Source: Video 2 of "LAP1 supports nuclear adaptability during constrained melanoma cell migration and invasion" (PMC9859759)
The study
The authors compare human melanoma cell lines from a primary tumour and from a metastasis of the same patient, and ask how the nuclear envelope and its proteins relate to migration through tight spaces. Part of the work concerns nuclear envelope blebs, small protrusions of the nuclear surface, and whether their membranes are intact or ruptured.

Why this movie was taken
It is the live-imaging half of a correlative light and electron microscopy experiment. A WM983B cell (from the metastatic lesion), with no drug treatment mentioned for this movie, was filmed on a gridded glass-bottom dish and then fixed so that the same nucleus could be examined by electron microscopy. The cell stably expresses GFP-NLS (green), a GFP carrying a nuclear localisation signal, which marks the nuclear interior; its distribution reports on whether the nuclear envelope is holding it in. Single panel, 4 frames; the printed clock runs from 0 to 6 min. Scale bar 5 µm.

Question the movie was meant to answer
Over these minutes, what do the outline of the nucleus and the distribution of GFP-NLS inside and outside it look like, and does either change?

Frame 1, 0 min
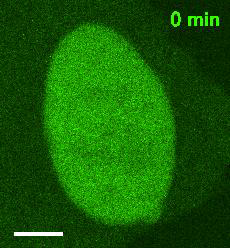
The nucleus of this metastatic melanoma cell is holding its GFP-NLS inside, so its envelope is working as a barrier at this moment. That envelope is a double membrane pierced by nuclear pores and backed by a lamin meshwork. Importins recognise the NLS and carry GFP in through the pores, and import has to outpace any leakage back out. If the membranes tear, the reporter spills into the cytoplasm within seconds to minutes. Once the hole is sealed, known from other cells to involve ESCRT-III and BAF, import gradually refills the nucleus.

Here GFP-NLS is strong throughout an ovoid nucleus, roughly 13 by 20 µm, and only faint in the surrounding cytoplasm, which argues against a large open rupture. A single frame cannot exclude a small leak or an earlier, repaired one. Slightly dimmer patches in the interior are probably nucleoli or dense chromatin that partly exclude the freely diffusing reporter.

The contour is smooth except at one end, where a small corner juts out beside a shallow notch. It contains GFP-NLS at about the nuclear level, so it is continuous with the nucleoplasm and may be a small bleb. The coming minutes test whether it grows, retracts or bursts before fixation for electron microscopy.

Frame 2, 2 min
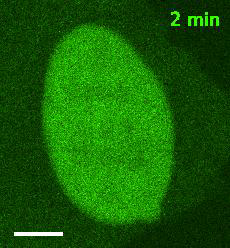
The nuclear envelope keeps its barrier through these two minutes. GFP-NLS stays concentrated inside at about the same level, and the cytoplasm beside the small corner gains no local signal, so import through the pores still appears to outpace leakage. A sizeable open tear would probably have shown by now as a cytoplasmic rise next to the hole. If the corner itself had opened it should have dimmed first, since a bleb can lose reporter while the main nucleus still looks full. A very small leak balanced by import would not be visible.

The small corner persists, still filled with GFP-NLS to about the nuclear level, so it has neither burst nor been sealed off from the nucleoplasm. It moves with the rest of the nucleus, which slides about 0.1 µm, and its own shape does not measurably change. A bulge that holds its shape for minutes suggests a local balance between pressure from inside and the resistance of lamina and membrane, possibly where the lamina is thin, but lamins are not labelled here. Meanwhile what is probably the cell's margin, beside the half of the nucleus farther from the corner, creeps outward by about 0.25 µm, so the cell is mildly active around a stable nucleus.

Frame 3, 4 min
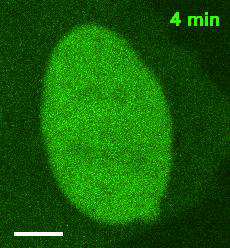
The envelope is still confining GFP-NLS at 4 min. The reporter stays about as strong in the nucleus and in the corner as before, and the cytoplasm next to the corner shows no clear plume or rise. Import and retention therefore seem to be in steady state, with no sign of a sizeable rupture or of refilling after one.

The nucleus slides a further 0.15 µm or so, away from the nearby cell margin, and turns by about half a degree with its ovoid shape kept. The small corner travels with it and has not clearly grown or retracted, so the nucleus behaves as one stiff body with the corner as part of its surface. Such a nudge is probably the cytoskeleton pulling or pushing on the nucleus through its LINC-complex links. Stage drift could contribute, but it is unlikely to be the whole cause, because the margin beside the far half of the nucleus continues to creep outward while the margin next to the corner stays nearly in place. The dim interior patches keep their arrangement and move with the nucleus, so they are stable nuclear structures, probably nucleoli or dense chromatin, rather than noise.

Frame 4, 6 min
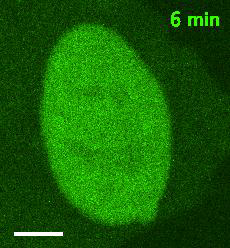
The envelope holds GFP-NLS to the end of the recording. The nucleus stays about as bright as before and the cytoplasm around the corner gains no signal, so import and retention remain balanced, with no sign of a sizeable rupture or of recovery from one over the 6 min.

The nucleus slides about another 0.1 µm in the same direction and turns very slightly, which moves the corner's flank by 0.1 to 0.2 µm toward the nuclear midline. Most of what happens at the corner is therefore the whole nucleus moving. The corner looks a little more sloped on its flank, and the notch on its other side perhaps 0.1 µm deeper, but both changes are close to the measurement limit and could come from a small tilt, so local bending of the envelope is not shown. The corner remains filled with GFP-NLS, so it is still open to the nucleoplasm and has not burst. The far margin of the cell has advanced a little more, so the cell was still changing shape around an almost unchanging nucleus. Whether the corner's two membranes and lamina are continuous is below this resolution and is left to the electron microscopy.

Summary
Importins carry GFP-NLS into the nucleus through the pores, and the envelope's double membrane, backed by lamina, keeps it there. A large tear would let the reporter spill out, and repair would let import refill the nucleus. Neither happens visibly here. From 0 to 6 min, this metastatic melanoma nucleus stays strongly filled and the cytoplasm stays faint, with only a few per cent of brightness change inside, so import and retention appear to be in steady state.

The ovoid nucleus, about 13 by 21 µm, has a small corner beside a shallow notch at one end, about 1 µm from what is probably the cell's margin. The corner holds GFP-NLS at about the nuclear level in all four frames, so its interior is probably continuous with the nucleoplasm. The nucleus slides about 0.3 µm in total, away from that margin, and turns by less than one degree. It moves as a nearly rigid body and carries the corner along. Over the same time the cell margin beside the far half of the nucleus creeps outward by up to about 0.7 µm, while the margin next to the corner hardly moves. Cytoskeletal force on the nucleus probably causes the slide. Stage drift may contribute, but is unlikely to explain it alone.

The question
The nucleus keeps a smooth ovoid outline apart from the small bleb-like corner, which persists through 0, 2, 4 and 6 min. Once the slide is allowed for, the outline hardly changes; the only hint is a slightly deeper notch at 6 min, near the measurement limit. The distribution of GFP-NLS does not visibly change: it fills nucleus and corner, stays faint outside, and forms no clear plume beside the corner.

The movie answers the question clearly for large, lasting ruptures, and all four frames show this. A companion movie of a ruptured bleb, filmed on the same schedule, shows what a leak looks like: the bleb loses roughly a sixth of its reporter within 2 min and a quarter by 6 min, and the cytoplasm beside it brightens by 2 min, before the main nucleus dims. Nothing comparable happens here. The movie answers only partly for membrane integrity, because a tiny leak balanced by import, a brief event between frames or an earlier repaired rupture could go unseen. Electron microscopy must show whether the membranes are continuous.

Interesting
The corner keeps its size and travels with the nucleus while the cell margin reshapes nearby. The envelope there may be a stable fold or stiff bulge rather than a bleb being inflated by pressure from inside. It also juts out by less than the 1 µm that some studies require of a bleb (PMC12669966), at least in this focal plane. I have low confidence in a fold over a small bleb. Imaging lamins, actin and microtubules in three dimensions, then disrupting LINC complexes, would test it.

Dim patches, about an eighth fainter than the rest of the interior, keep the same arrangement in all four frames and move with the nucleus. They are probably nucleoli or dense chromatin that partly exclude GFP-NLS. I am confident that they are real, less so about their identity. Fibrillarin and DNA labels would settle it.

A faint signal fills the cytoplasm throughout and drops sharply at what is probably the cell's margin. It may be newly made or slowly leaking reporter, or autofluorescence. The sharp margin argues against general out-of-focus haze as its main source. I am unsure which. Untransfected controls and repeated cytoplasmic bleaching while measuring nuclear loss could separate these.

